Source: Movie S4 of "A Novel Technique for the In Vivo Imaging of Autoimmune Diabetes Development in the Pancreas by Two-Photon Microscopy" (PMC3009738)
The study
The authors surgically expose the pancreatic tail of living, anaesthetised mice and use two-photon microscopy to film immune cells around islets in a transfer model of autoimmune diabetes.

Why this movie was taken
It is a close-up, computed view from the raw recordings in Movie S3. Unpurified splenocytes from P14 mice (T cell receptor specific for the viral GP33 epitope, mostly CD8 among the T cells) expressing DsRed were transferred into mice whose beta cells express LCMV-GP antigen and GFP; recipients then received GP33 peptide, CpG and Poly I:C. Imaging was on day 7-8, just before clinical diabetes. Red: surfaces of transferred leukocytes. Green: surfaces of GFP-expressing beta cells. These are isosurface renderings, not raw fluorescence. Three panels side by side, each with its own clock; which Movie S3 recording each comes from is not stated. One frame per minute, 0 to 14 min. White bar, lower left of each panel: 10 µm. The colour strip at lower right is unexplained.

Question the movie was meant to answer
How do individual transferred leukocytes move and behave in relation to nearby beta cells over time?

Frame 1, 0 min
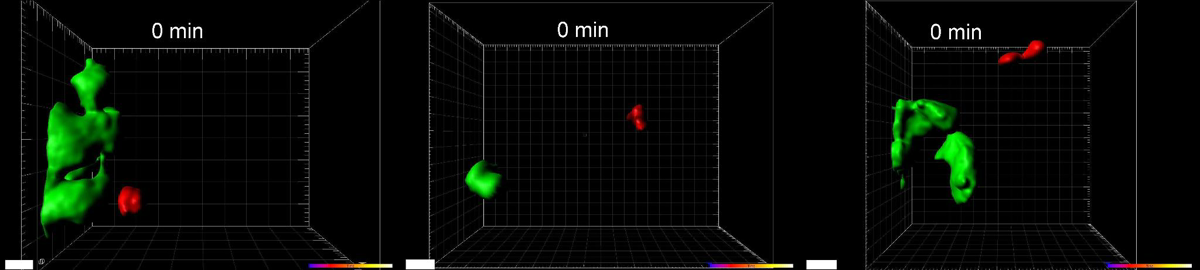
Insulin-secreting beta cells here carry GFP and the viral LCMV-GP antigen, making them targets for P14 CD8 T cells, whose receptor recognises the GP33 peptide on MHC class I. From other work, such T cells, once primed by peptide and the innate stimuli CpG and Poly I:C, leave the blood, crawl through islet tissue by actin-driven amoeboid motility, and stop to kill with perforin and granzymes or release IFN-γ when they find antigen. The movie asks whether single transferred leukocytes wander, approach or dwell beside beta cells just before diabetes appears. Because the splenocytes were unpurified, DsRed alone does not prove that a cell is a P14 T cell.

At the start, the three leukocytes sit in different relations to their potential targets. One, compact and about 8 by 11 µm, lies some 6 µm from a multicellular beta-cell mass; a second is nearly 50 µm from a fragment about the size of one beta cell; the third is stretched into two joined lobes, a shape typical of a crawling cell, about 20 µm from the upper of two irregular beta-cell groups. The ragged beta-cell outlines could reflect ongoing destruction, but surface thresholding could produce them too, and the upper group's straight outer side is where the imaged volume cuts it off. Contact cannot be judged without depth, nor motility from one time point.

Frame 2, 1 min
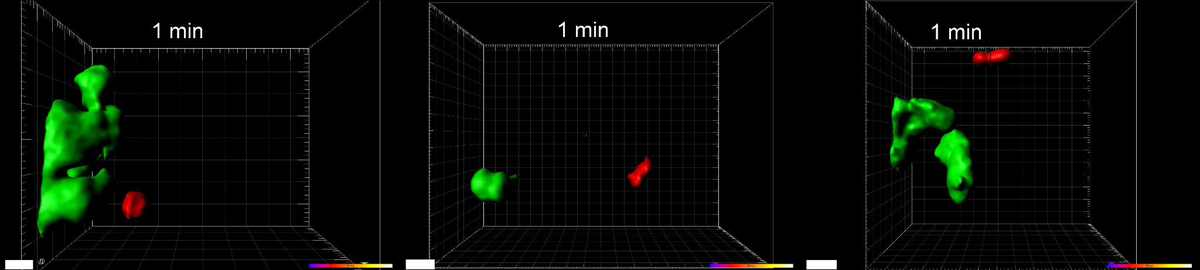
The three leukocytes already behave differently. The one beside the large beta-cell mass stays compact and drifts only about 2 µm, slightly away from the mass, while the beta-cell surfaces move less than 1 µm. It travels little but is not locked to its targets, so it may be loosely held by adhesion or simply pausing. The leukocyte far from the lone beta-cell fragment has become elongated and lies roughly 20 µm from its earlier position, if it is the same cell. That is fast: in another two-photon model of diabetes, CD8 T cells averaged about 7 µm per minute in exocrine tissue and 3.5 in islets [PMC5778106], although averages hide faster bursts. Its path runs mostly past the fragment rather than straight at it.

The two-lobed leukocyte advances about 11 µm, ending closer to the beta-cell groups in this view. Its narrow waist thickens and its length shortens, which fits a crawling cell drawing its rear forward, probably by myosin contraction after the front squeezed through a gap. One step cannot separate attraction to beta cells from random search.

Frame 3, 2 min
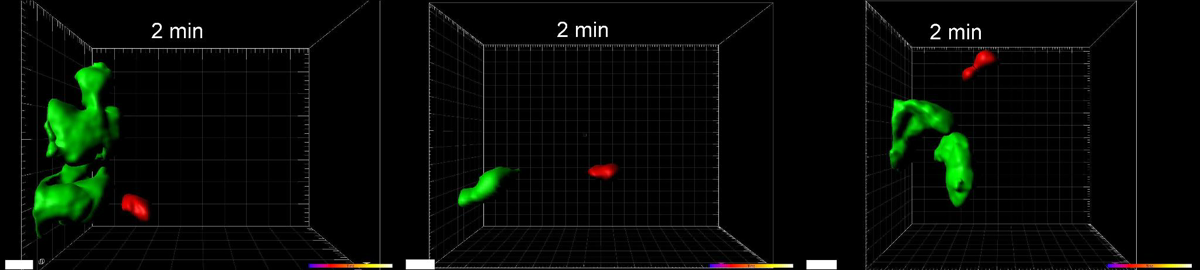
The two mobile leukocytes are now crawling in directions that shorten their distance to beta cells, while the third changes shape without travelling. The leukocyte facing the lone beta-cell fragment turns and covers about 13 µm, narrowing the gap in this view to roughly 25 µm, so its earlier sideways step did not set its course. The two-lobed cell sends a slim lobe onto new ground toward the beta-cell groups while its bulk trails, as when actin pushes a front forward before the rear follows; its centre moves only about 5 µm. Chemokines from the inflamed islet could bias both paths, but two approaches could also be chance: earlier imaging of P14 cells in mice with this beta-cell antigen described random-walk migration [PMC4983548].

The leukocyte beside the large mass lengthens from about 11 to 13 µm and narrows, with its centre nearly fixed. It is therefore active, perhaps probing or gripping locally, and its stillness need not mean an arrest on antigen.

The beta-cell mass appears to split and the fragment to stretch, but beta cells do not crawl like this; thresholding or tissue shift explains it better than killing.

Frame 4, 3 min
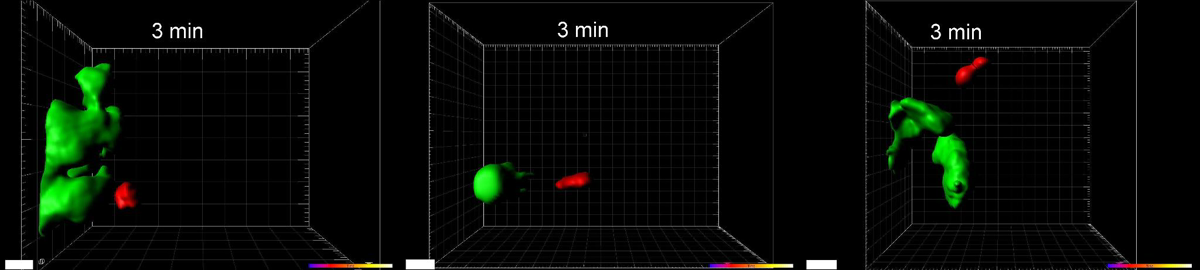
All three leukocytes are now moving toward nearby beta cells, each at its own pace. The one beside the large mass, nearly still until now, shifts 5–6 µm and cuts the visible gap from about 7 to 4–5 µm, while landmarks on the mass barely move. It also shortens and rounds up, so its earlier stillness looks more like a pause than a stable arrest. A visible gap remains, so this is approach, not contact.

The leukocyte facing the lone fragment keeps its heading for another 11 µm or so, elongated and tapered in front. Such persistence fits a polarised crawling cell, perhaps guided by chemokine. The fragment now appears as a ball with small pieces. Dying cells can round and bleb, but this leukocyte is not touching it and thresholding could do the same.

In the two-lobed leukocyte, the leading lobe is now the larger and the rear the smaller, while the whole cell moves only about 4 µm. Its contents have probably been squeezed forward through the waist, supporting the front-first, rear-following motion suggested earlier.

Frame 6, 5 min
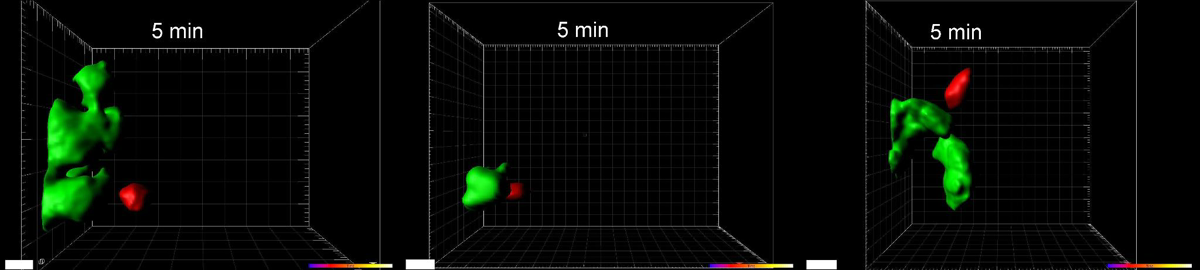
The leukocyte facing the lone beta-cell fragment reaches its edge in this view: it covers about 14 µm in one minute, and its visible part then shifts about 7 µm. At the fragment its visible area halves within that minute, and its front shows a notch that follows the beta cell's outline. It has therefore probably passed partly behind the beta cell, so the apparent slowing and rounding cannot be read as an immune synapse, where a T cell does slow and round. Apparent contact is not proven recognition, and the fragment's new bulge is not evidence of killing.

The formerly two-lobed leukocyte shows a clear crawling cycle. It first stretches to about 17 µm with its tail held, then the tail pulls in and the body thickens, leaving its front within a few micrometres of the upper beta-cell group. Its centre moves only 3–4 µm per minute, well below the 11 µm of its first step.

The leukocyte beside the large mass comes within 2–3 µm of its edge, then backs away about 5 µm. The approach was a brief excursion, perhaps local sampling without stable adhesion.

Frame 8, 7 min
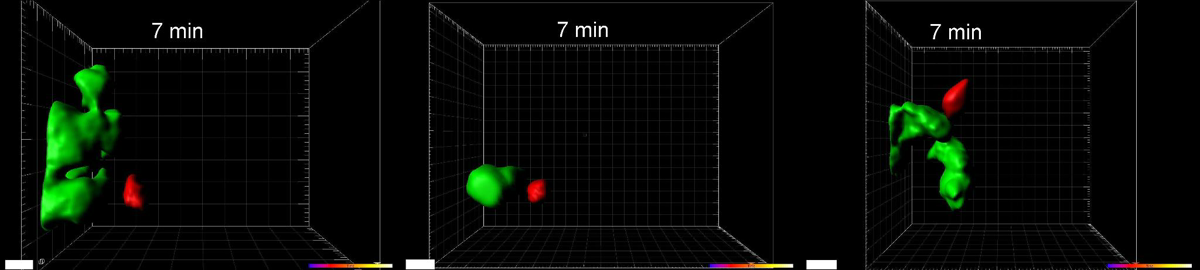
The leukocyte at the lone beta-cell fragment stays for only a minute or two before drawing back. First only a thin crescent of it shows, running parallel to the beta cell's flank; a minute later a compact cell of its former size lies about 5 µm from the fragment. A T cell can flatten against a target, but losing and regaining most of its outline this quickly fits better with a cell lying mostly behind the beta cell and re-emerging. The encounter was short: in two-photon data on virus-infected targets, killer-cell contacts averaged about 12 minutes [PMC7793284], although brief, moving contacts can also signal. The fragment persists without shrinkage; killing is not visible, and delayed death is not excluded.

The formerly two-lobed leukocyte, already down to about 4 µm per minute, slows further to 1–2 as it reaches the upper beta-cell group. Its tail shortens first, then its broadened front advances to the group's edge in this view. Because most of its slowing came before this edge, antigen recognition alone does not explain it; adhesion or tight tissue could also brake it.

The leukocyte beside the large mass elongates to about 13 µm but hardly travels, leaving a gap of roughly 6 µm: local probing again.

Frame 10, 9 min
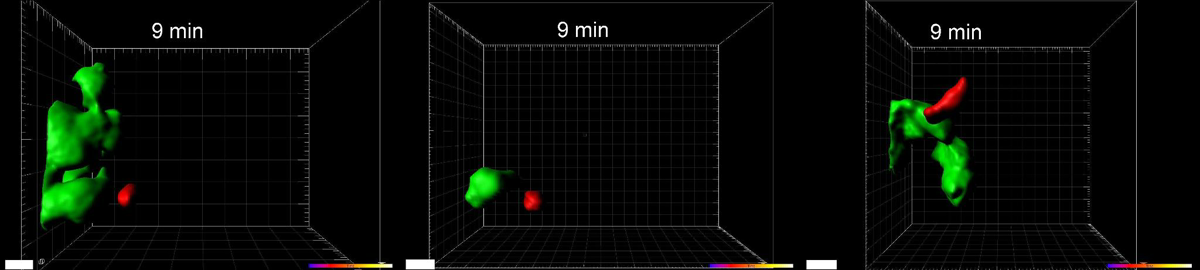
The leukocyte at the upper beta-cell group resumes crawling after a pause. It barely moves for one minute, then its front extends about 6 µm along or over the group while its rear stays put, stretching the cell from about 14 to 19 µm. A front probing while the rear remains anchored fits renewed actin protrusion with retained rear adhesion. It argues against a rounded, fully arrested killer, though not against antigen signalling during motion. Overlap in this view still does not prove contact.

The leukocyte near the lone beta-cell fragment hovers. It drifts 3–4 µm farther, then returns by a similar distance, staying compact. This suggests lost directional persistence, perhaps local search or weak adhesion. The fragment's outline shrinks by about a third and its side extension thins while the leukocyte stands clear of it, so thresholding is likelier than killing.

The leukocyte beside the large mass rounds up, then shifts 2–3 µm, narrowing the gap by only about 1 µm and still without visible contact. Its outline falls to about half its earlier area, which may reflect reorientation, thresholding or sinking partly out of the imaged depth.

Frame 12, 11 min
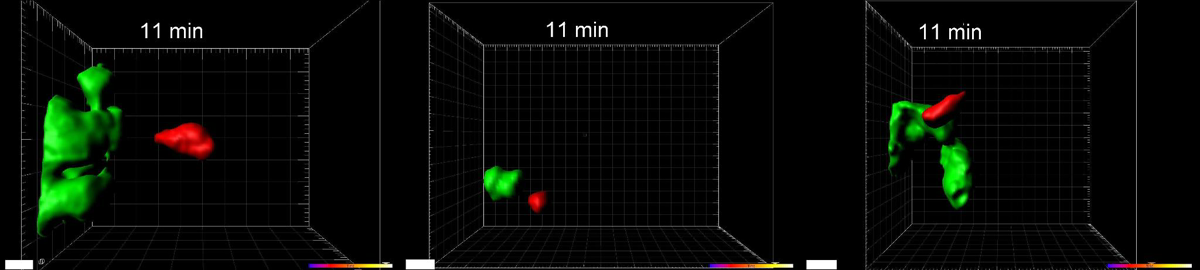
Beside the large beta-cell mass, the compact leukocyte is no longer seen and a much larger one appears, apparently moving away. The leukocyte surface first shifts nearly 20 µm and breaks into pieces within a few micrometres of another part of the mass; a minute later a single body about 22 µm long lies some 12 µm out, broad end outward and narrow end behind, as in a crawling cell with a trailing uropod. Pieces followed by one body make dying by fragmentation unlikely. The body covers about five times the area of the compact cell two minutes earlier and more than twice its usual outline, and the jump is far longer than any earlier step of that cell. Another leukocyte entering the rendered volume is therefore at least as likely as one cell switching to fast migration; many DsRed leukocytes crowd around islets in the companion raw recordings.

The leukocyte at the upper beta-cell group keeps its front in place while its far end pulls in about 3 µm and then holds. This fits rear contraction against an anchored front, without proving antigen recognition.

The leukocyte near the lone fragment barely moves. The fragment looks smaller at the end, but one frame, with possible clipping or thresholding, cannot show killing.

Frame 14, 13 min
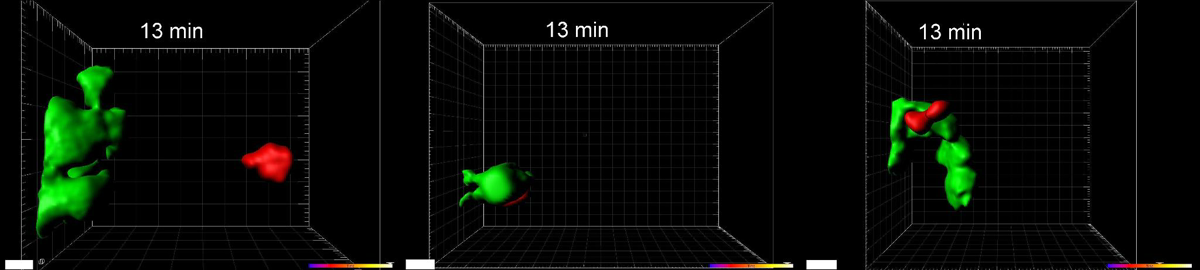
The large leukocyte beyond the beta-cell mass is migrating away. It shifts about 9 µm, then about 23 µm in the next minute, widening the gap to roughly 45 µm. Its visible area halves and then doubles, and its thin tip points forward at the middle time point and backward at the last. The outward travel fits fast amoeboid crawling, but such changes leave its polarity and speed uncertain and could even hide a second cell. Because its link to the compact cell is unproven, this is outward migration rather than a demonstrated release from beta cells.

At the lone fragment, the leukocyte first extends a small knob toward the beta cell, closing the gap to 1–2 µm, then lies largely behind it in this view, so hovering has turned into renewed approach. The beta-cell surface doubles in width within a minute, too abruptly for growth; depth shift or thresholding is likelier. This weakens the apparent shrinkage at 11 min as a sign of damage.

The leukocyte at the upper beta-cell group pauses, then both ends advance about 5 µm along or over the group. A bulky front lobe joined to a smaller rear reappears, suggesting crawling through a constriction rather than lasting arrest.

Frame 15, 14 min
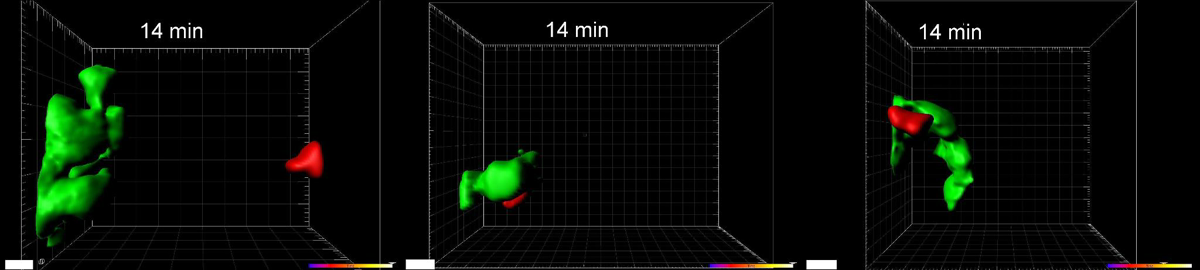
Two of the three leukocytes end the movie still travelling, while the third stays beside its beta cell. The large one beyond the mass keeps its outward heading. Its narrow rear advances about 16 µm and its front about 12 µm, shortening the cell and widening the gap to some 60 µm. Rear retraction would explain this, but the newly straight, flat front suggests that the cell is being cut off at the edge of the imaged volume, so its true length is unknown.

The leukocyte over the upper beta-cell group advances another 5–6 µm at both ends, and its waist disappears into one wedge-shaped body. This could be a cell emerging from a constriction, but its front is now also straight and lies where the beta-cell group itself is cut off, so part of the wedge shape may be the volume's edge. Continued travel still supports crawling along the group over arrest.

At the lone fragment, the leukocyte remains a partly hidden crescent for a second minute, following the beta cell's outline; it could be pressed against the cell or lie behind it, so contact is unproven. The fragment's outline grows by almost half and its protrusions change again, with no sign of loss. The movie shows approach, lingering and outward migration, but no demonstrable killing.

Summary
In this model, primed P14 CD8 T cells are expected to crawl through the islet by actin protrusion and myosin-driven rear retraction, pausing where beta cells present GP33. The DsRed leukocytes, whose T-cell identity is unproven, all moved but behaved differently.

The leukocyte beside the large beta-cell mass stayed compact and within 2–8 µm of it from 0 to 9 min, with small excursions. By 11 min a body more than twice its usual outline was moving away, reaching a gap of about 60 µm at 14 min; it may well be another cell.

The leukocyte facing the lone beta-cell fragment crawled to it, mostly at 11–14 µm per minute, and arrived around 5 min. It was probably partly behind the beta cell at 5–6 min, lay about 5 µm off at 7 min, hovered nearby, then lay partly hidden again at 13–14 min.

The two-lobed leukocyte alternated front extension with rear retraction. It slowed in steps from 11 to about 1 µm per minute by 7 min, when it reached the upper beta-cell group, crept at 1–3 µm per minute until 12 min, then sped up to about 6 along or over the group. No beta cell was visibly killed.

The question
The movie answers partly. Individual leukocytes approach, linger beside, return to and move along beta cells, changing shape as they go. Approach and return at the lone fragment show at 2–5 and 12–14 min; slowing and then creeping along the upper group at 1–7 and 8–14 min; lingering at the large mass at 0–9 min. Departure from that mass at 10–14 min holds only if one cell is followed, which the sudden change in size and speed makes doubtful.

No leukocyte shows a clear, lasting arrest on a beta cell. Contact, antigen recognition, killing and chemotaxis remain unproven, because these are single-view surfaces of a few selected cells, without depth measurements, signalling or death reporters, or a control for antigen.

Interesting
First, the leukocyte at the lone fragment draws back and returns (5–14 min). Repeated brief encounters could add up to damage without a stable synapse: imaging and modelling of virus-infected cells found death likelier after multiple contacts [PMC7793284]. Confidence is moderate for the return, low for its function. Test: image calcium in P14 cells and caspase activity in beta cells, with and without GP antigen.

Second, the leukocyte at the upper group does most of its slowing before it reaches the group, then keeps creeping, stretching, and forming and losing a waist (1–14 min). Islet chemokine could brake it, as CXCR3 signalling slows CD8 T cells in islets in another diabetes model [PMC5990596], or it could be scanning beta cells through a moving contact or following matrix or capillaries. Confidence is moderate for the slowing, low for the cause. Test: label vessels and collagen, and block CXCR3, MHC class I or LFA-1.

Third, the body seen beyond the large mass is much bulkier and faster than the compact cell before it, covering about 23 µm in one minute (10–14 min). Another leukocyte, perhaps myeloid, may have entered, or a stationary cell may have switched to rapid migration. Confidence is low. Test: inspect the raw volumes at shorter intervals and transfer purified P14 CD8 cells.

